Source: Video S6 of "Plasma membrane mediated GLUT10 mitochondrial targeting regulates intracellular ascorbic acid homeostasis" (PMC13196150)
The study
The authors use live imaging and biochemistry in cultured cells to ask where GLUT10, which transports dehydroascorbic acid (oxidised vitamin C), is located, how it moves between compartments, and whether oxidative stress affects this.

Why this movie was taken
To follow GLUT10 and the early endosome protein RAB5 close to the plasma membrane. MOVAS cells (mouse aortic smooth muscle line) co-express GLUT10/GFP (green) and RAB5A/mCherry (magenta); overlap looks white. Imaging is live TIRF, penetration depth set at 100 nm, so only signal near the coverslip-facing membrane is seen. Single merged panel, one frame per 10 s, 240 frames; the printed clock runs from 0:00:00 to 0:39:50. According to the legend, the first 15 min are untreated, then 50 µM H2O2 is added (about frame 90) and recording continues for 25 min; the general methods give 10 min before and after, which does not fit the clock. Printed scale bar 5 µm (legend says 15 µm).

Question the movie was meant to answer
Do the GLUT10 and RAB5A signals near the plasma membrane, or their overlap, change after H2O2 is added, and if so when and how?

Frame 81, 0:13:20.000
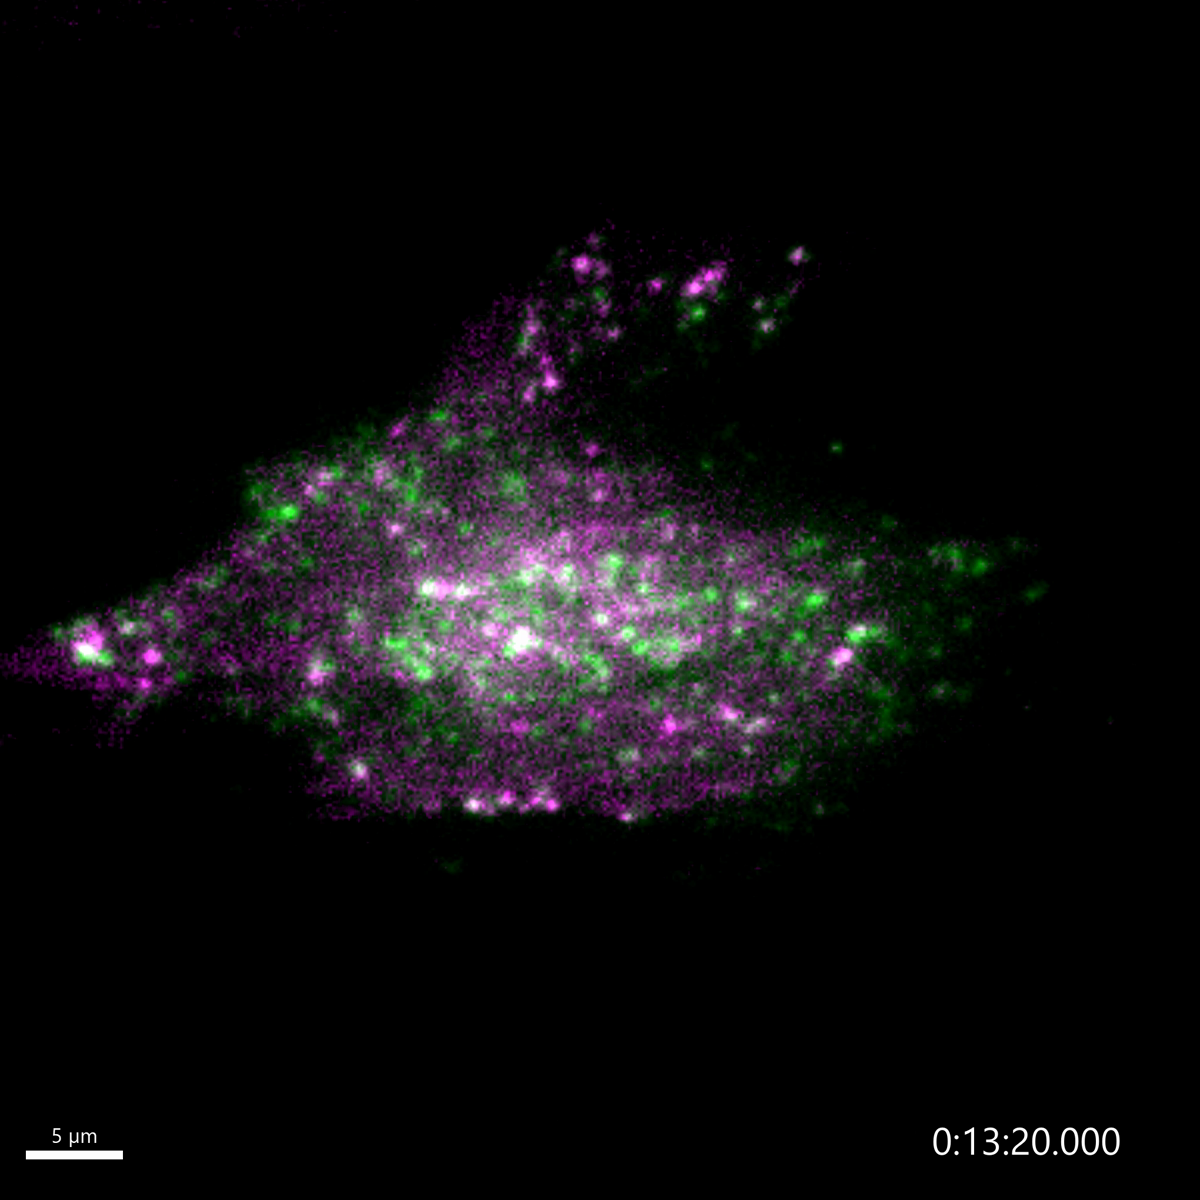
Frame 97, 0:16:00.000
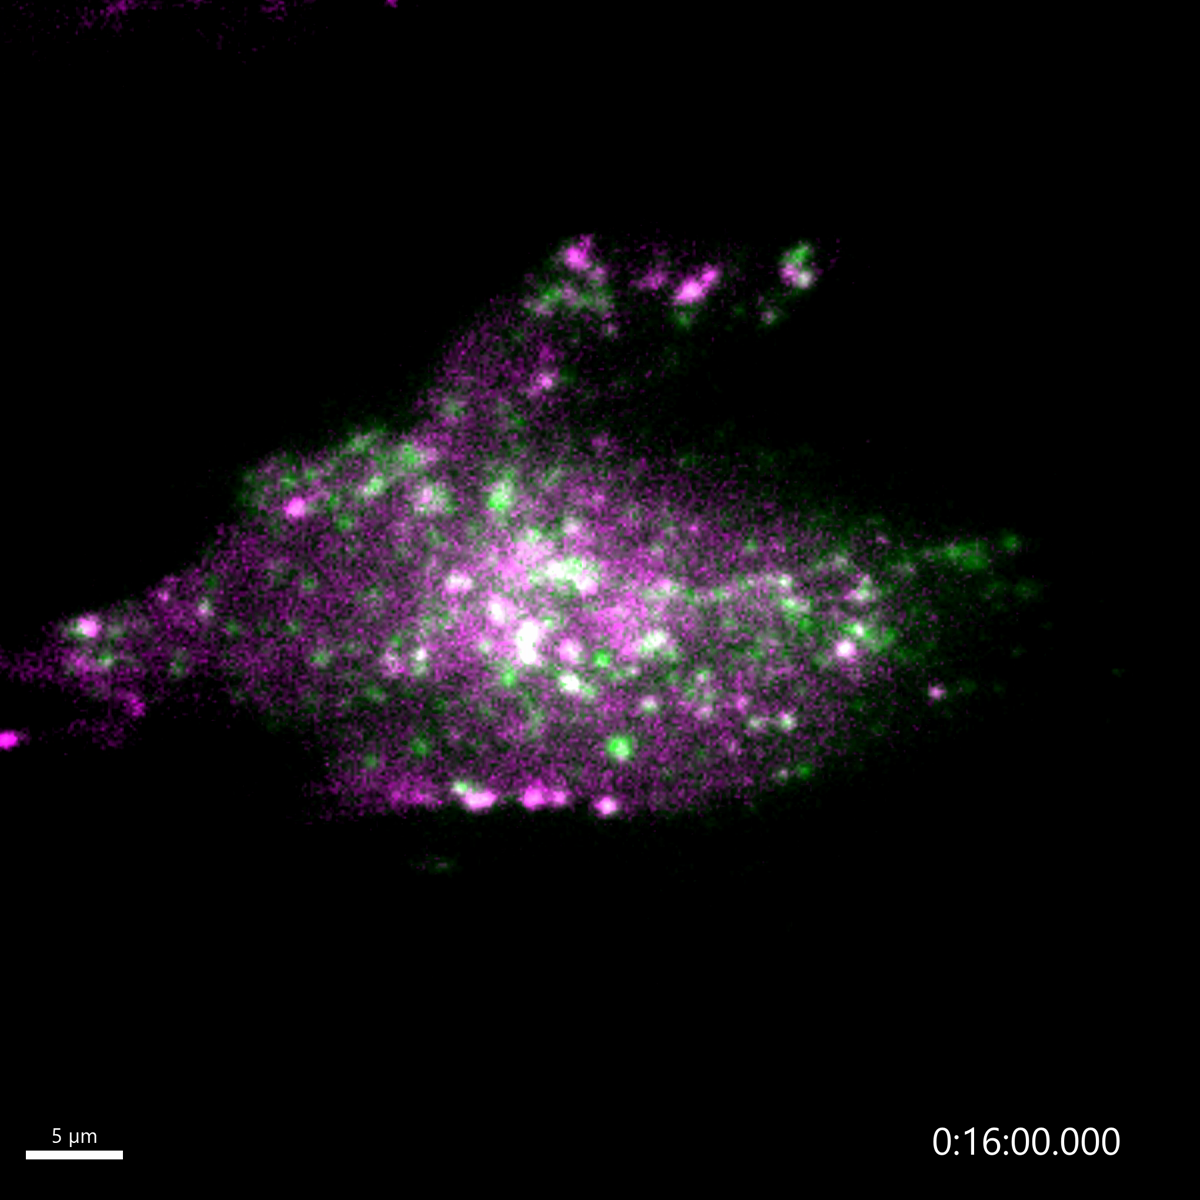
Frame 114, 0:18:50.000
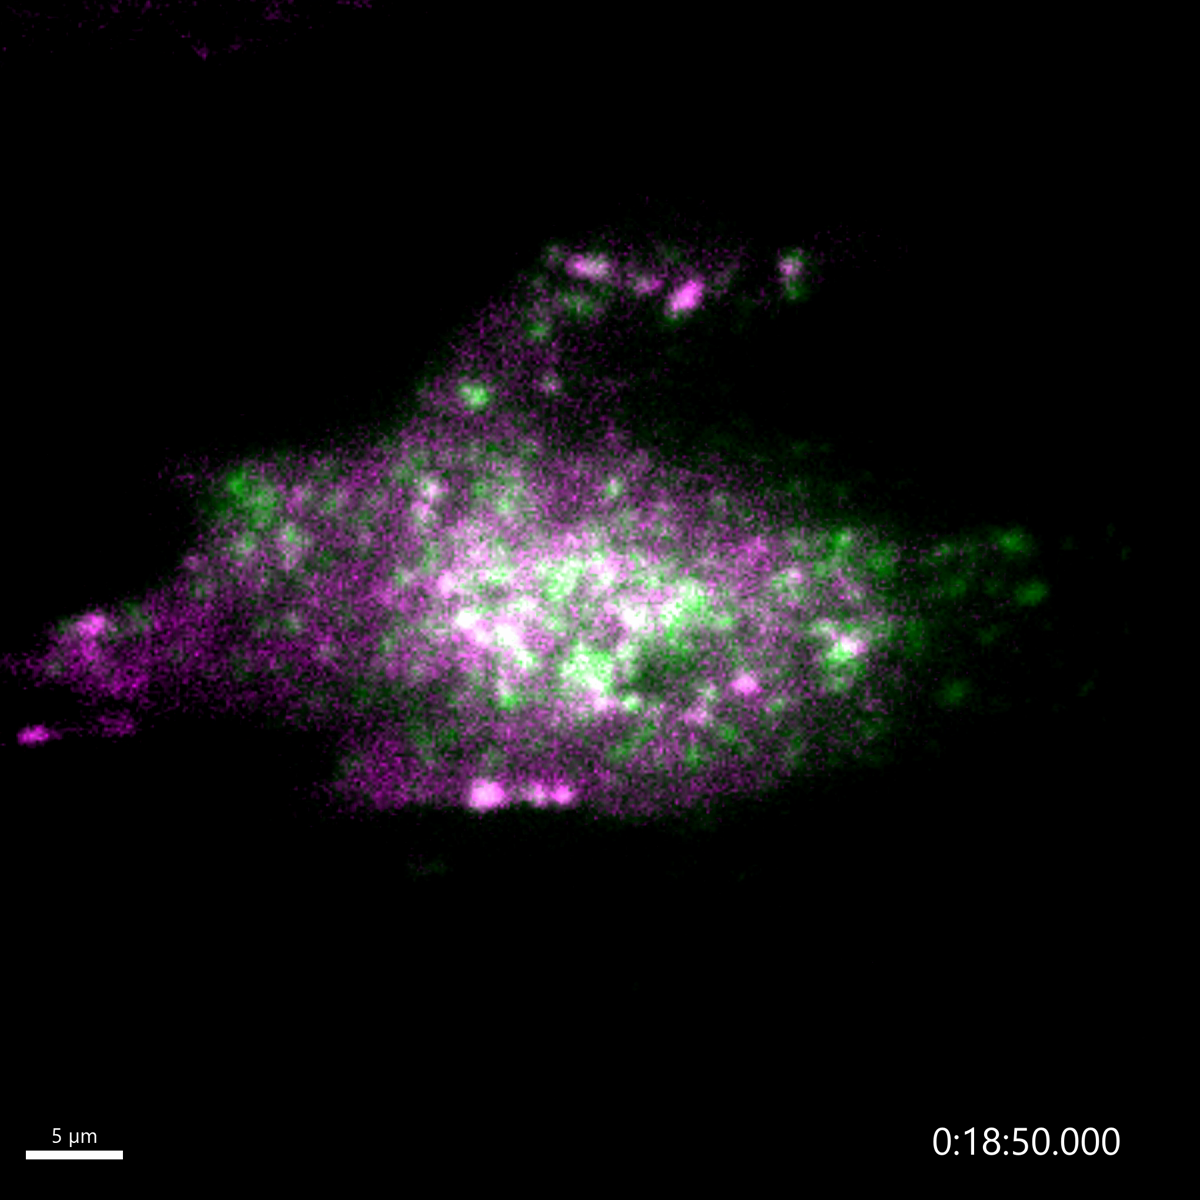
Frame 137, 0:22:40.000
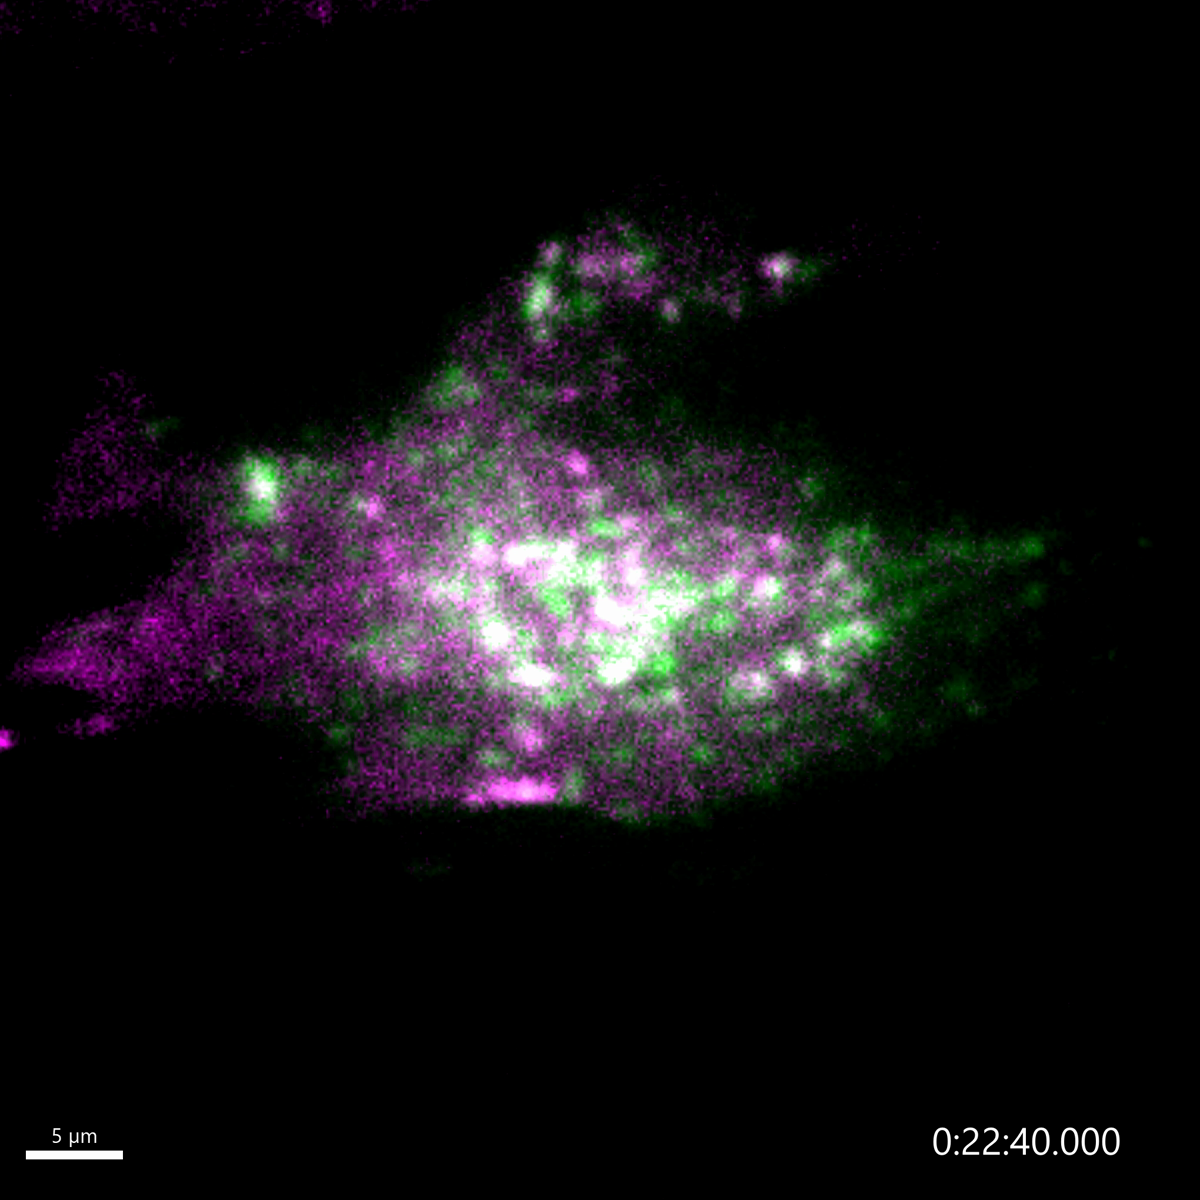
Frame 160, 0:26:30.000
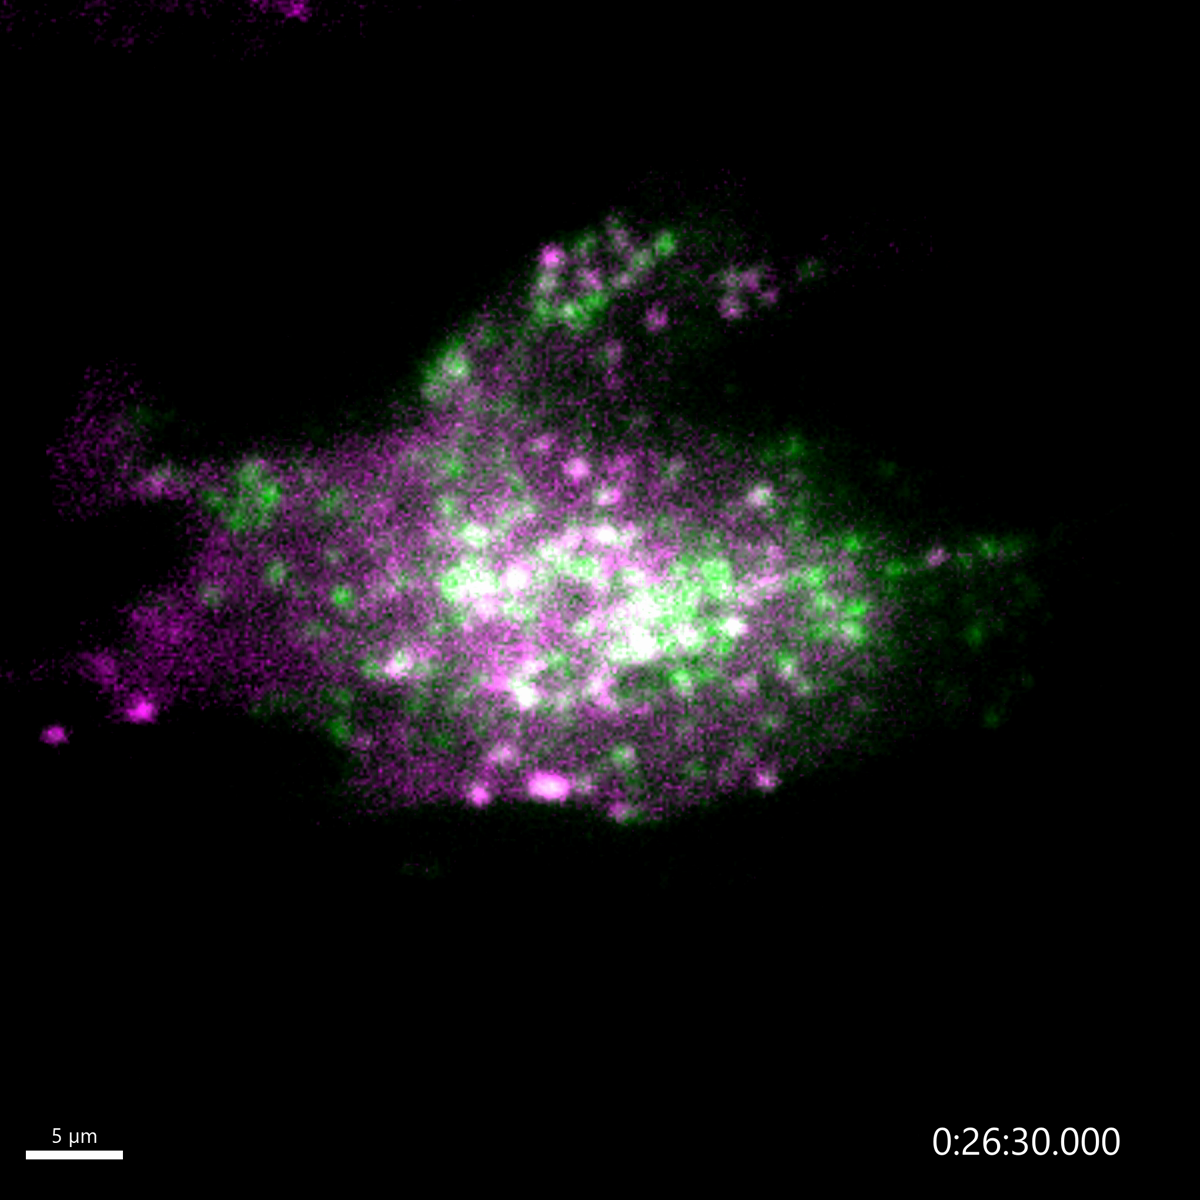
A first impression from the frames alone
RAB5A haze steps up first and GLUT10 follows over minutes, without a matching rise in shared spots. Frames and note measurements: RAB5A haze rises across the cell from about 15:00 and is largely up by 16:30. GLUT10 climbs more slowly, to about 50% above the prior level by 18:50. The proportion of coinciding spots does not rise. Established: RAB5 cycles between GTP-bound membrane and GDI-extractable cytosolic pools, and stress signalling can alter that cycle. Inference: there may be two separable responses, a fast change in soluble or cortical RAB5A and a slower arrival of GLUT10 carriers, rather than joint entry into early endosomes. A purely proportional optical gain would not obviously give different time courses. However, haze and deep puncta respond differently to evanescent depth and slow focus drift, and spots broaden at the same time.

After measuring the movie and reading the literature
Two signals brighten at different speeds after peroxide
In one filmed cell, an early-endosome protein brightens near the underside within seconds of peroxide addition and a vitamin C transporter starts with it but climbs more slowly, half-way about 100 seconds later; the picture blurs meanwhile and there is no film of a mock addition, so the cause is undecided.

The test that would settle the cause, a vehicle addition with a membrane dye and free fluorophore in several cells, is not in the paper's movies. Everything here is one cell and one addition.

What is seen: after the addition both proteins brighten at the cell's underside, at different speeds. In the centre RAB5A is half-way up by frame 95.5 and GLUT10 by 104.8, about 99 s apart in pooled tiles (7.9-12.0 frames). Singly, 37 of 44 timed tiles have RAB5 first and 7 have GLUT10 first, median lag 4.1 frames. Unsaturated percentiles and local-minimum haze keep the order.

Two details change. GLUT10 does not start late: by frame 93 it is up 11% and RAB5 20%, although GLUT10's step is barely above its own baseline jumps. What lags is a slow GLUT10 climb. And shared spots rise briefly, 0.41 to 0.46, then fall to about 0.35. Blur with matched noise lowers them to 0.39, with double noise to 0.36, so much of the fall may be image quality.

Is it trafficking? I first leaned to a shared optical or cell-height change. The channels' gains match across tiles, but as much in untreated windows. An untreated start also favours RAB5 early in 41 of 54 tiles, though its lag is far shorter (1.65 frames) and lacks the later GLUT10 excess. GLUT10 spots blur from 6.2 to 8.2 px, but blur is half-way at frame 98, ahead of GLUT10, and removing it leaves a lag of 9.9 to 26 frames. In the left process GLUT10 falls as RAB5 rises. Pure defocus is thus rejected; a height or depth change acting on differently layered proteins is not. Conversely RAB5 spots do not brighten, and the corrected GLUT10 gain ranges from 1.05x to 1.51x according to the slope used. The cause stays undecided.

The paper plots the intensities in Figure 6C, where RAB5 tops out near frame 100 and GLUT10 near 115; the text read does not discuss the lag. Its lasting rise in GLUT10-positive RAB5 vesicles (Figure 6D) was not reproduced from rendered video (0.70, 0.78, 0.68), but my denominator differs. Supplements searched gave no TIRF control.

Redox control of the Rab5 cycle is known, as is peroxide-driven Rab5 relocation. What is left as new is small: a measured lag, a joint onset and an accompanying blur in an already plotted trace.

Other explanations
1. Two true cellular responses (fast RAB5A, slower GLUT10), about 25%. FOR: lag robust to measure and to width correction; GLUT10 1.19x in the slow phase where the fit gives no RAB5 gain; GLUT10 leaves the left process. AGAINST: no vehicle, 1 cell; RAB5 spot contrast does not rise (137, 136, then 90); 7 of 44 timed tiles have the reverse order.

2. Mixed: RAB5 step optical or height-related, slow GLUT10 gathering real, about 25%. FOR: residual GLUT10 excess in 46 of 54 tiles in the slow phase. AGAINST: GLUT10 peak contrast falls; with the late width slope the width-corrected GLUT10 gain is only 1.05-1.12x, though 1.40-1.51x with the untreated slope.

3. Display scaling, saturation or splice, about 5%. Against: lag kept in unsaturated percentiles, no repeated or jumped frames; same order in Figure 6C.

Falling coincidence: blur alone leaves it at 0.41-0.42. Blur plus noise matched to the later frames gives 0.39, twice that noise 0.36, against 0.34 observed. Image quality therefore explains part, perhaps most, of the fall; it is not safe evidence that carriers separate from RAB5.

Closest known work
Nearest: PMC13196150 (source; opened). Same cell, same curves in Figure 6C. Left as new: only the measured lag, the joint onset and the blur that accompanies it.

PMC2043495 (TXNL1 and GDI, 2007; passages opened): oxidative stress via p38MAPK raises GDI capture of Rab5 and fluid-phase uptake. Same: redox-sensitive Rab5 membrane/cytosol cycle. Differs: no seconds-scale TIRF step; extraction alone does not predict more membrane signal.

PMC5847334 (Rab5 and Alsin, 2018; passages opened): H2O2 moves Rab5 from early endosomes to mitochondria. Differs: HeLa; no TIRF or GLUT10 in the passages read.

PMC7662403 (GLUT4 TIRF assays; passages opened): transporter TIRF rise in many cells with focus hold. Differs: insulin, GLUT4.

PMC4493547 (TIRF pharmacology; passages opened): background only.

PMC5578206 (GLUT10 in fibroblast ER; abstract only): makes a deeper GLUT10 pool plausible.

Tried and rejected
Saturation and black level. Sideways jump or repeats. Pure defocus as whole cause. Blur alone as cause of falling coincidence; blur plus noise is not rejected. 'GLUT10 rise tracks blur' as strong evidence: weakened, since blur leads and detrending lowers r. Width corrections depend strongly on which frames set the slope. Edge and neighbour fold changes not relied on because of display clipping. Band-ratio sharpness dropped as noise-prone. Two scripts failed and were rerun.

